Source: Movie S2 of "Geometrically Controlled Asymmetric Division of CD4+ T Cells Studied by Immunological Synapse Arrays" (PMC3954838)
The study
The authors place primary CD4+ T cells from C57BL/6 mice on glass printed with "immunological synapse arrays": small round activation sites carrying anti-CD3 and anti-CD28, surrounded by an adhesion field coated with ICAM-1. They vary site size and spacing and examine how T cells divide.

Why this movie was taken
It is one of three representative live recordings of T cells undergoing cytokinesis on the arrays. Cells had been on the array about 32 h, and positions containing mitotic cells were chosen for filming. Single panel: DIC (grey) overlaid with fluorescence of the activation sites (red; labelled antibody on the surface, not a marker inside cells). Live imaging used sites 10 µm wide, spaced 15 or 25 µm; the spacing here is not stated, but the scale bar suggests 25 µm. A white arrow is drawn beside the central cell. Images every 30 s for 1.5 h; printed clock (hr:min) 00:00 to 01:30. Some frames are repeated. Scale bar 10 µm.

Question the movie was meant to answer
How do the dividing cell and its daughters behave relative to the activation sites during and after cytokinesis?

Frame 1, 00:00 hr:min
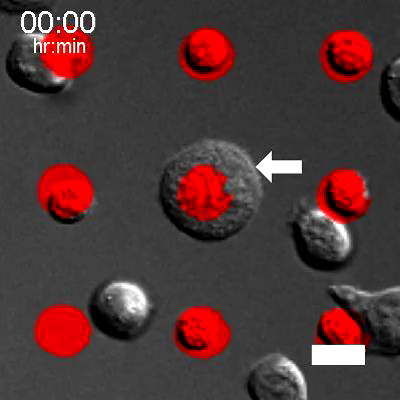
CD4+ T cells are sitting on a surface that imitates scattered antigen-presenting contacts. Each 10 µm site offers anti-CD3, which triggers the T cell receptor, and anti-CD28, which supplies costimulation; the surrounding ICAM-1 binds the integrin LFA-1, so cells can adhere and crawl between sites. In other work, a T cell that meets such signals stops, forms a synapse, grows for about a day and then divides repeatedly. Mitosis makes the cell round up and rebuild its cytoskeleton, so the experiment asks whether the dividing cell keeps its hold on the site, and whether its daughters stay, share it or leave.

After about 32 h, the arrowed cell has grown into a blast roughly 19 µm across, covering its whole site and spilling onto ICAM-1. It is round, evenly granular and has no clear nuclear outline or furrow, so it is probably in mitosis before cytokinesis, although DIC alone cannot show chromosomes or spindle. Its low relief suggests that it is still broadly spread on the surface. Several much smaller cells occupy other sites and have probably grown little or are dying. Nearby, one cell with a ruffled edge and another with a drawn-out process look polarised, as crawling T cells do.

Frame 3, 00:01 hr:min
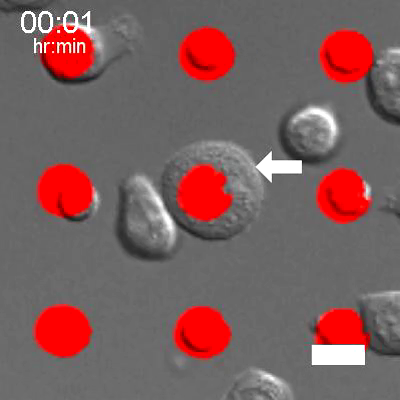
The arrowed cell holds its place while neighbouring T cells move past it. It still covers its site, round and about 19 µm across, with no furrow or elongation. A minute is short compared with mitosis, so this fits a cell still before cytokinesis but does not prove it.

By contrast, two neighbours each travel roughly 18-20 µm over ICAM-1, covering about 13 µm in the second half-minute. One, which looked round earlier, becomes pear-shaped and ends up against the arrowed cell; the other rounds up as it leaves the site beside the arrowed cell. Crawling on LFA-1 and ICAM-1 could contribute, but activated T cells on ICAM-1 with chemokine average about 15 µm/min [PMC3153890], and both cells move the same way at up to about 27 µm/min, so loosely held cells drifting in the medium is at least as likely. Another cell moves onto a site and spreads a thin, ruffled process beyond it, which does look like actin-driven crawling. The contact does not visibly deform the arrowed cell. The small cells barely move on their sites, whether held by receptors or simply inactive.

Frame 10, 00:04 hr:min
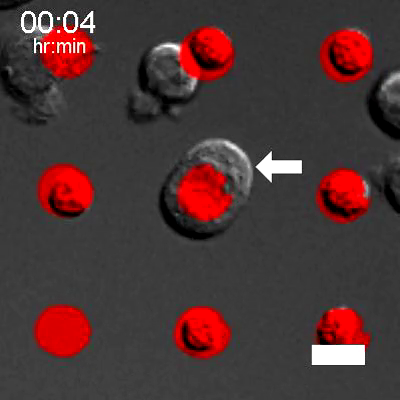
The arrowed T cell begins to elongate, the first visible step toward division. It stays round until about 00:02, becomes slightly oval by 00:03, and by 00:04 is roughly 20 µm long and 15-16 µm wide, with its site still beneath it. This supports the earlier reading of mitosis before cytokinesis. Spindle elongation in anaphase, with cortical tension falling at the poles, probably drives the stretch, but the chromosomes cannot be seen and no furrow has formed. Its edge also looks steeper, perhaps because the cell is pulling in its spread margin, though the DIC contrast changes between frames. The daughters would probably separate along the long axis.

The neighbour that touched it crawls away within a minute, rounding and then stretching before it reaches another site. It slows at that site's edge while putting out ragged processes, perhaps stopping in response to anti-CD3, although two minutes cannot show a stable synapse. Another cell spreads and slides partly off its site, so contact with a site does not always hold a cell.

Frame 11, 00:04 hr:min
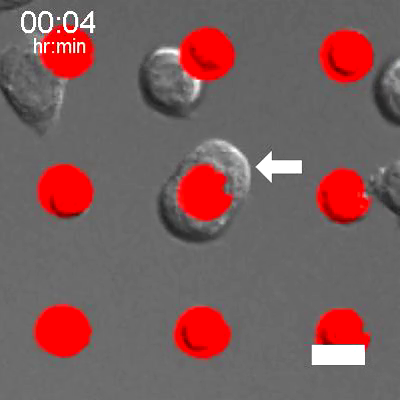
The arrowed T cell is probably entering cytokinesis. Over about half a minute it lengthens only slightly, to roughly 20-21 µm, while its flanks flatten and begin to dip inward at mid-length, giving it a faint waist. The likely cause is an actomyosin ring assembling where the anaphase spindle midzone activates RhoA at the cortex, although neither is visible here and the indentation is still shallow. The waist lies over the activation site, with a pole extending onto ICAM-1 at either end. If the furrow closes there, both daughters would start out touching the site.

The neighbour beside the next site withdraws its ragged processes and becomes smooth and nearly round, yet remains at the site's edge. Those processes were therefore short-lived and not evidence of a spreading synapse. Another neighbour draws its ruffled margin into a tapered point, while a third reaches a granular, ruffled edge to a site. The small cells stay put; their fainter relief follows a change in image contrast.

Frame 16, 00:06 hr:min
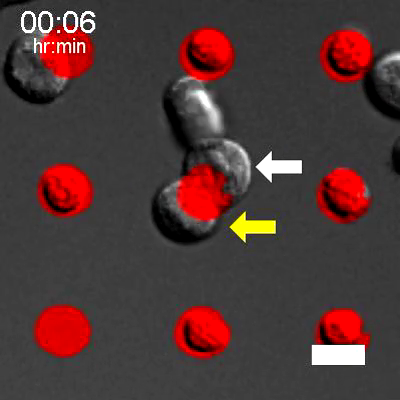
The arrowed T cell is now in cytokinesis. Between 00:04 and 00:06 its faint waist deepens into a distinct cleft on one flank, while the opposite flank mostly flattens, leaving two similar lobes (the second now has its own arrow) still broadly joined. Length grows only to about 22 µm, so this phase is mainly constriction, probably by an actomyosin ring closing unevenly. Uneven furrows occur in other dividing cells; local adhesion could contribute here, but that is a guess. The cleft remains over the activation site, so both future daughters overlap anti-CD3/CD28.

The smooth neighbour at the next site did not settle: it stretches sideways, rounds up, then elongates across the ICAM-1 gap to press against one lobe, making a lasting synapse there unlikely. Another neighbour draws in its tapered tail and rounds up, and the ruffled cell withdraws from its site. The sites' dimmer appearance is a display change, not antibody loss.

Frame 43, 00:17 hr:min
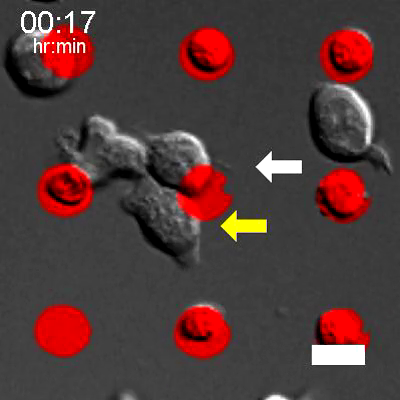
The arrowed T cell finishes constricting, and its two similar-sized daughters quickly return to a crawling state. A clear boundary crosses the site by 00:10 and a gap shows by 00:12, although a thin midbody bridge could persist unseen, so abscission is not proven. One daughter grows a tail by 00:12-00:14, then ragged processes at its opposite end by 00:16; its sister spreads, then rounds again. As mitotic kinase activity falls, Rho-GTPase signalling probably shifts from ring constriction to front-rear polarity. By 00:17 both have shifted the same way, several micrometres, uncovering much of the site, yet each still overlaps its edge and they remain neighbours. The shared anti-CD3/CD28 contact is thus loosening, not yet lost.

The neighbour that pressed on the dividing cell peels away, forms a tail, then touches the daughters again. Small cells at two sites wander around their sites and return, so my suggestion that they might be simply inactive does not hold for these; receptor tethering is plausible.

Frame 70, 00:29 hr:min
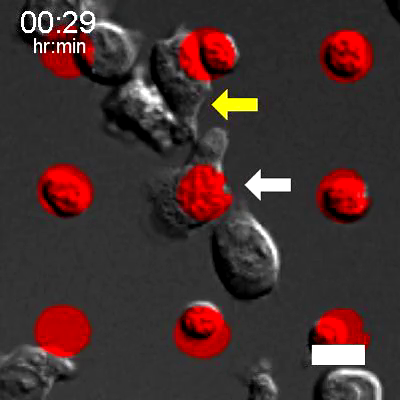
The two daughters part unevenly: both come off the mother's site, and only one returns to it. By 00:21 they sit on opposite sides of the site. The white-arrowed daughter then pushes her body well onto ICAM-1, and by 00:25 she spans roughly 25 µm with a forked rear, one arm on the site and the other reaching along its edge to her sister. T cell receptors bound to anti-CD3 probably held that rear; LFA-1 or the link to her sister could also have done so. While the front is still out, she spreads across the site and beyond it on the opposite side; the front then collapses. By 00:27 she lies beside her sister with only an edge of each on the site, and at 00:28 the site is almost bare. Within about a minute she spreads back and covers it completely, so even near-complete departure is reversible.

The yellow-arrowed daughter moves away between 00:27 and 00:29 to the neighbouring site, already occupied by a small cell. Her narrow rear still reaches toward her sister, so a lasting midbody bridge remains possible. Why the sisters differ is unknown: unequal inheritance of signalling molecules is possible, but so is chance crawling, and neither position is necessarily final.

A strongly blebbing cell enters around 00:26 and is beside the daughters by 00:27, either dying or briefly contracting its cortex.

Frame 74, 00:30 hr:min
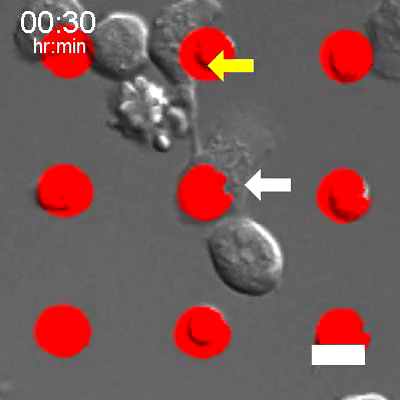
The daughters are still joined by a thin strand, so the parting of their bodies has not ended the connection. As the yellow-arrowed daughter crawls on past the side of her new site, her trailing end draws out into a straight thread about 10 µm long that ends at her sister's margin. Its straightness suggests tension. It could be an uncut cytokinetic bridge, where microtubules and membrane persist until ESCRT-III cuts them, or a tail adhering to the sister or to ICAM-1; DIC cannot tell these apart. The arm that joined the sisters around 00:25 favours a link that has persisted, though it cannot be followed without a break.

The white-arrowed daughter pulls in her lobe facing her sister, rounds up over the site, then by 00:30 sends a very thin fan roughly 10 µm onto ICAM-1, probably an actin-driven lamellipodium. Her granular body follows while the opposite margin withdraws, so her hold on the site may be loosening again.

The neighbour's blebs become larger and more distinct; about four minutes of blebbing makes apoptosis more likely, though not certain.

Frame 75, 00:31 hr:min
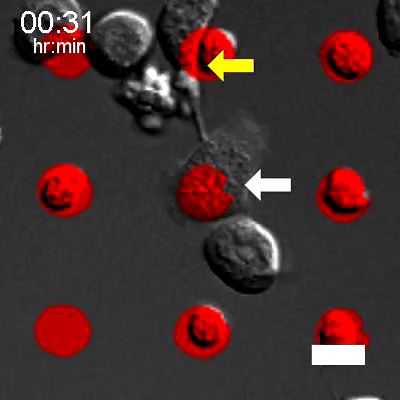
The white-arrowed daughter is spreading again over the mother's site, so my suggestion that its hold was loosening now looks weaker. Its flat, granular body lies across the site, and a thin, ragged margin reappears on the side that had withdrawn, while its fan on ICAM-1 shrinks slightly. Actin-driven spreading where receptors engage anti-CD3 could explain this, but one minute does not establish a stable synapse; the clearer texture over the site is partly a display change.

The thread still links the sisters, but it is shorter and tilted, with a broader taper on the yellow-arrowed daughter's side. Its far end has moved a few micrometres with its sister's advancing margin, which suggests real attachment to her rather than to ICAM-1 alone. A midbody bridge and an adhesive tail both remain possible.

The blebbing neighbour rearranges its blebs and shifts slightly, so its actomyosin cortex is probably still active, as in early apoptosis. Another neighbour backs away from a more distant site.

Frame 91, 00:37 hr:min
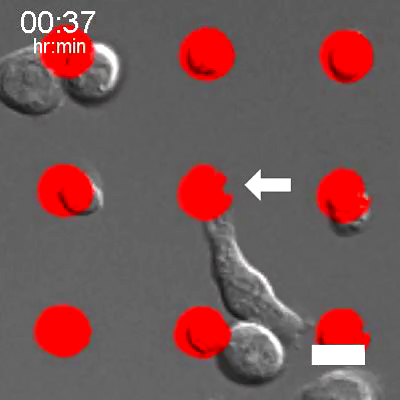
The sisters separate, and the white-arrowed daughter leaves all but the edge of the mother's site, so the respreading at 00:31 was not a lasting hold. As the yellow-arrowed daughter crawls past her new site, the thread lengthens to at least 15 µm and stays attached to her sister's margin into 00:34. The white-arrowed daughter changes direction before it goes: by 00:33 she has put out fringes on the far side, and by 00:34 most of her body has poured off the site away from her sister while the thread is still taut. Only in the next half-minute does the link disappear, the yellow-arrowed daughter's tail shortening toward her and a short stub remaining at her sister's margin. Release of tension therefore did not start the turn, although it may have eased the escape; a spontaneous polarity switch would look similar. Whether the thread was cut by abscission, snapped, or was an adhesive tail letting go remains unresolved. The yellow-arrowed daughter has left the field by 00:36.

By 00:37 the white-arrowed daughter is about 27 µm long, with a ragged front near another site and a narrow rear lingering at the old site's edge, probably residual adhesion behind actin-driven advance.

The neighbour ahead of her moves to another site's edge and rounds up. The blebbing cell leaves alongside the yellow-arrowed daughter, perhaps carried by her.

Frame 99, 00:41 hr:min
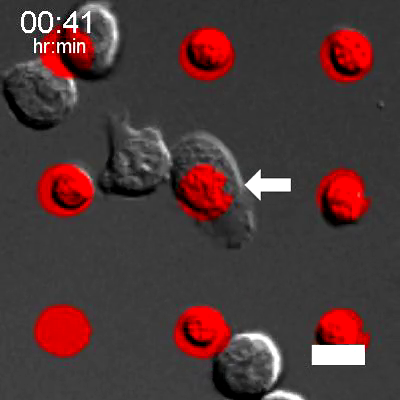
The white-arrowed daughter reverses direction and reoccupies the mother's site, where she had kept only a narrow rear. At 00:38 that rear reaches back over the site while her front still advances to the edge of the diagonal site, stretching her to roughly 35 µm. By 00:39 the rear spreads there, and only then does the former ragged front become smooth, blunt and retract. Within another minute a broad, thin fan advances beyond the site and her body follows, pulling in the old front. Because respreading comes before the far front gives way, renewed receptor signalling at the lingering contact may have restarted actin assembly there, with contraction at the opposite end. Spontaneous repolarisation, or the obstructing neighbour, could also explain the reversal.

A granular T cell enters near the neighbouring site, crosses the gap and touches her by 00:40; it could be her returning sister, but its identity cannot be established. By 00:41 her fan has shrunk and a thin process extends toward the opposite side, leaving her spread across the site. Contact may have prompted this, but it still does not show a stable synapse.

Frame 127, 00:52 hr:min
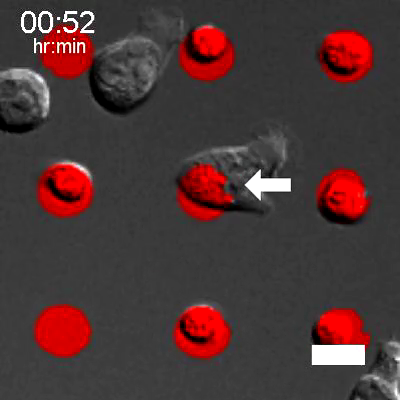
The white-arrowed daughter keeps leaving the mother's site and returning, so it seems to tether her without stopping her migration. At 00:43 she covers it with two broad fans pushed out on one side. By 00:44 she has swung the opposite way, her body on ICAM-1 and only a margin touching the site. At 00:47 she is bent and stretched to about 30 µm, a narrow stretch of cell crossing the site to a ruffled tip beyond it; by 00:49 she is spread over it again, roughly 19 µm wide. At 00:52 a ragged fan pulls her off once more.

Competing actin fronts, with one end still holding anti-CD3, would explain this. In other T cells, PKCθ breaks synapse symmetry and WASp restores it, and human naive CD8 T cells on 10 µm anti-CD3 spots can stay for hours while remaining motile [PMC5775504]; something similar may operate here, though random turning near the site is possible. The granular neighbour has left her by 00:43, so it cannot explain the later reversals, but other large cells come close to her front at 00:45 and press against her at 00:47-00:48, so contact could have influenced the return then.

Other large T cells brush sites and move on within minutes, while most small cells stay put.

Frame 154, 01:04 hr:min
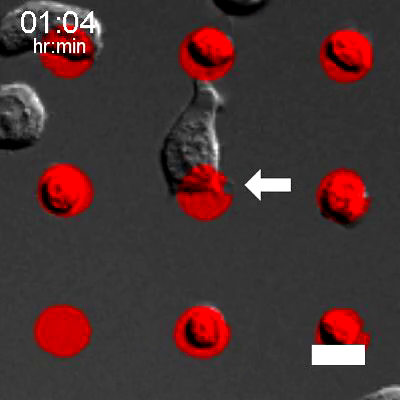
The white-arrowed daughter probably stays tethered to the mother's site while her protrusive front swings around it. By 00:54 the fan of 00:52 has given way to a broad lamella on the opposite side, and by 00:58 she is stretched diagonally across the site. Around 01:01 she pushes a ragged lobe away from the next site, then reverses within a minute: a thin fan at 01:02 heads the other way and her body follows, until at 01:04 she is about 22 µm long, her narrow tip at the next site's edge and her rear on half of her own. T cell receptors could hold the rear while actin-driven protrusions compete elsewhere, with contraction drawing in the losers. A granular T cell presses close at 00:58, so her identity afterwards is likely, not certain.

At the next site, a large neighbour settles around 00:56 and leaves by 01:02. The small cell there is displaced, skirts the site's edge and returns, which fits receptor tethering, although passive pushing by the neighbour could account for it too.

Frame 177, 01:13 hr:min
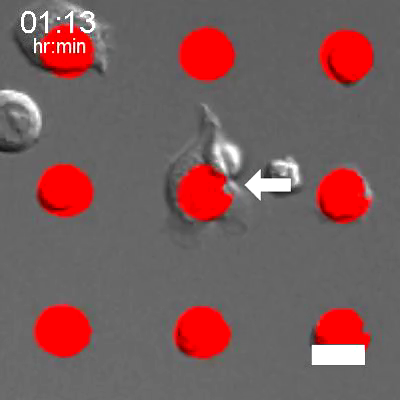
The white-arrowed daughter returns to the mother's site and probably brings a small cell with her. By 01:05 her narrow tip touches this cell, which comes off the next site. At 01:06, with the cell still at her tip between the sites, a fan already opens on the far side of her own site, so the retained rear again becomes a front. By 01:07 she covers her site with a bright, round body at her margin, while the other site stays empty. The two probably adhere, perhaps through LFA-1 and ICAM-1 or because the small cell is dying and sticky, and contraction of her old front could have dragged it. Any receptor tether holding the small cell to its site therefore yielded easily.

She keeps turning: a lobe on one side at 01:10 gives way to a stretch the opposite way by 01:12, then she spreads over the site with thin fans and a pointed process by 01:13. The round body stays with her throughout. A separate ragged cell or fragment enters around 01:11 and sweeps past in one steady direction, at up to about 15 µm in half a minute, so it is probably drifting loosely.

A large neighbour at another site similarly swings its lamella onto ICAM-1 and back.

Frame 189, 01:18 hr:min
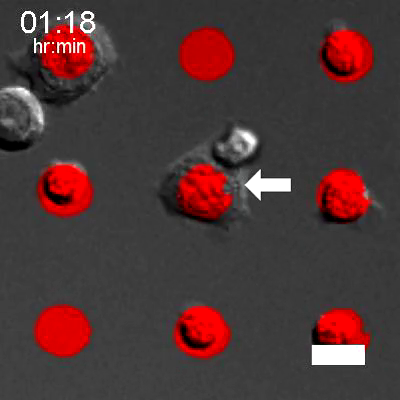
The white-arrowed daughter goes through another excursion and return, much like the reversal at 00:38-00:41. By 01:14 her body pours onto ICAM-1, and by 01:16 she stretches to the edge of the next site, leaving so slight a rear that most of her own site is bare; the round body partly hides what remains at its edge. Her front bends aside there by 01:17, while a thin protrusion appears at the far edge of the mother's site. Within about a minute it broadens into a fan, the old front contracts and she covers the site again. That order supports renewed actin assembly near a retained anti-CD3 contact, perhaps triggered by receptor signalling, though the small cell occupying the next site could have obstructed her.

The round body trails from one edge of the site to the other, then crosses back as she reverses, which strengthens the case for adhesion and dragging.

At the neighbouring site, a cell extends ragged processes, then draws back over the site by 01:18. The loose ragged body keeps travelling the same way and leaves the field within a minute, as expected of a drifting cell.

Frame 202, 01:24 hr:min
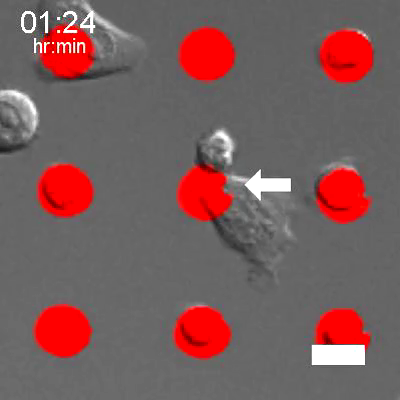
The white-arrowed daughter holds the mother's site for about four minutes while trying several directions, then starts another excursion. A tapered process at 01:19, a thin one on the opposite flank at 01:20 and paired lobes at 01:21 each disappear within about a minute, and a forked fan at 01:22 fares no better. By 01:23 that side has become smooth and blunt, while a faint fan opens opposite. Her body follows within a minute, leaving her about 22 µm long, with a ragged front on ICAM-1 and a rear still touching the site. Competing actin fronts, with contraction behind the winner, fit this; a retained anti-CD3 contact probably anchors the rear, although the display change hides detail over the site.

The round body stays at the site's edge beside her rear, so it could be trailing through adhesion or independently stuck there.

The large neighbour also swings its protrusions around a retained site, so this tethered searching is not unique to the new daughter.

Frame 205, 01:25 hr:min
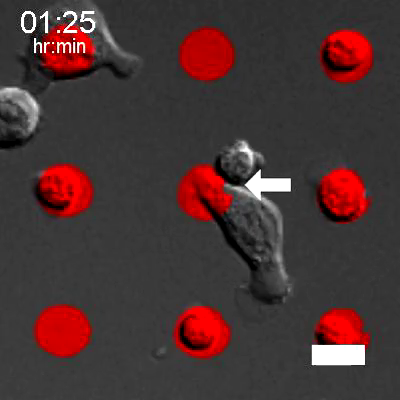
The white-arrowed daughter turns a broad, exploratory front into a single leading lobe and crawls farther from the mother's site without letting go of it. In about a minute the ragged ruffles along one flank disappear and that edge becomes smooth, while the tip grows into a blunt lobe with a very thin fan, heading into the ICAM-1 gap rather than toward a site. She lengthens from about 22 to 26 µm, and her tapered rear still lies over part of the site. Actin assembly has probably concentrated at this tip while cortical contraction smooths the flank; her stretched shape fits a rear still held by anti-CD3.

The round body moves about 5 µm along her margin in the direction she is advancing, which favours adhesion and dragging over being independently stuck to the site. Its small surface bulges could be blebs.

The large neighbour shrinks its broad lamella to a knobbed process and opens a thin fan on the opposite side, another reversal around a retained site.

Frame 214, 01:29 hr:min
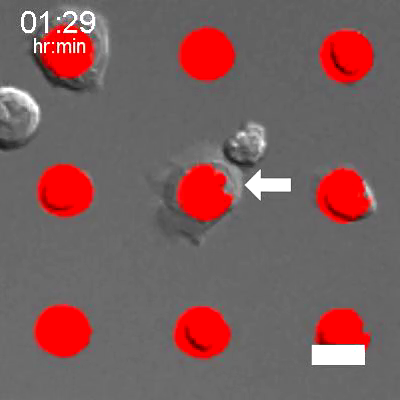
The white-arrowed daughter makes another long excursion, close to the reach she had at 00:38, then snaps back onto the mother's site, so a very narrow retained contact is enough to bring her home. By 01:26 her rear has thinned to a neck at the site's edge. By 01:27 that rear broadens again over the site while her front still advances, stretching her to roughly 33 µm, its tip almost at the diagonal site. Within about a minute the front collapses and her body covers the old site, with thin fans opening on the far side by 01:29. Because the rear respreads before the front gives way, as it did at 00:38, actin assembly probably restarted at the anti-CD3 contact, with myosin contraction then pulling in the loser. Spontaneous repolarisation remains possible.

The round body moves outward beside her neck and returns with her, which further supports adhesion and dragging. The large neighbour withdraws its knobbed process and rounds up over its own site.

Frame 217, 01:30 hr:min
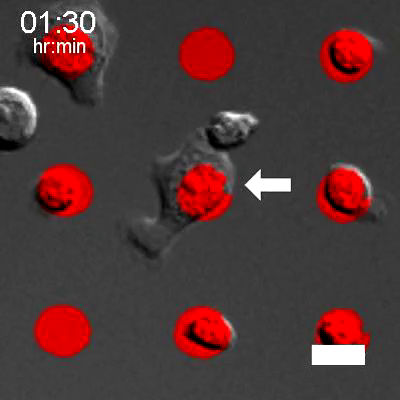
The white-arrowed daughter ends the recording still tethered to the mother's site and probing again. Her ragged fans at 01:29 give way within a minute to one blunt lobe with a thin edge, pushed onto ICAM-1 on the side away from the round body, while her body still covers most of the site and she lengthens to about 26 µm. Actin assembly has probably concentrated at this lobe, with anti-CD3 holding the rest.

The round body shifts about 4 µm, and becomes elongated and pointed, while a narrow extension of her margin still reaches it. This shape change suggests an active cortex, so simple dead debris is less likely.

The large neighbour respreads over its site with a tapered process, and two small cells put out thin processes, so these are not inert.

Over the movie, division began over a shared site; one sister left the field, while the other stayed near it without settling into a visibly stable synapse.

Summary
An activated CD4+ T cell divides on an anti-CD3/CD28 site, and its daughters resume crawling within minutes. Receptor engagement on the site and LFA-1 grip on ICAM-1 probably compete: the first holds the cell, the second supports migration. The mother, a blast about 19 µm across, covers her site at 00:00, elongates by 00:04 and cleaves over the site by 00:06. A gap separates two similar-sized daughters by 00:12, and by 00:17 both look polarised and overlap only the site's edge. By 00:28 both have moved almost entirely off it; the white-arrowed daughter respreads over it by 00:29, while the yellow-arrowed daughter reaches the next site. A thread still joins them into 00:34, then goes, and the yellow-arrowed daughter leaves the field by 00:36. The white-arrowed daughter stretches off the mother's site by 00:37, returns by 00:41, and repeats such excursions, including 01:14-01:18 and 01:25-01:29. She ends at 01:30 over most of the site, probing again. Competing actin fronts around a retained anti-CD3 contact would explain this, but neither actin nor signalling was imaged. In other work, human naive CD8 T cells on 10 µm anti-CD3 spots likewise stay for hours while remaining motile [PMC5775504].

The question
The movie answers this partly. The dividing cell stays on its site throughout cytokinesis, with the furrow over it (00:04-00:06), so both daughters begin in contact with it (00:12-00:17). They then behave differently: one passes a neighbouring site and leaves (00:29-00:36), while the other repeatedly leaves and regains the mother's site without visibly settling (00:28-00:29, 00:37-00:41, 01:18, 01:30). Her identity is likely rather than certain after close contacts with other T cells around 00:40, 00:47 and 00:58. The two companion recordings show other outcomes: both daughters moving away, or each holding a separate site. Single divisions cannot show how often each occurs, and DIC cannot show whether a contact is signalling. The departed sister's later behaviour is unknown.

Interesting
1. The retained rear can become the new front. At 00:38-00:39 and 01:27-01:29 the contact at the site respreads before the far front collapses, and similar sequences appear at 00:25, 01:06 and 01:17. Local receptor signalling could restart actin assembly there. The order is clear; the cause is uncertain. Imaging F-actin and calcium, with sites lacking anti-CD3 or with Src-family kinase inhibition, would test it.

2. A thread links the sisters into 00:34, and the white-arrowed daughter pours off her site before it disappears, so release of tension did not start her turn. It could be a late midbody bridge or an adhesive tail. Thin threads also join the sisters for many minutes in the companion recordings (still present after 00:50 in one), which favours a persisting cytokinetic bridge without proving it. Labelled tubulin and CHMP4B, plus laser cutting of the thread, would distinguish these and test the effect on polarity.

3. A small round cell travels with the white-arrowed daughter from about 01:05 and becomes pointed by 01:30. Adhesion and dragging are likely; whether it is a living partner or a dying cell is unclear. Annexin V with a viability dye, and LFA-1 blockade once contact has formed, would help.

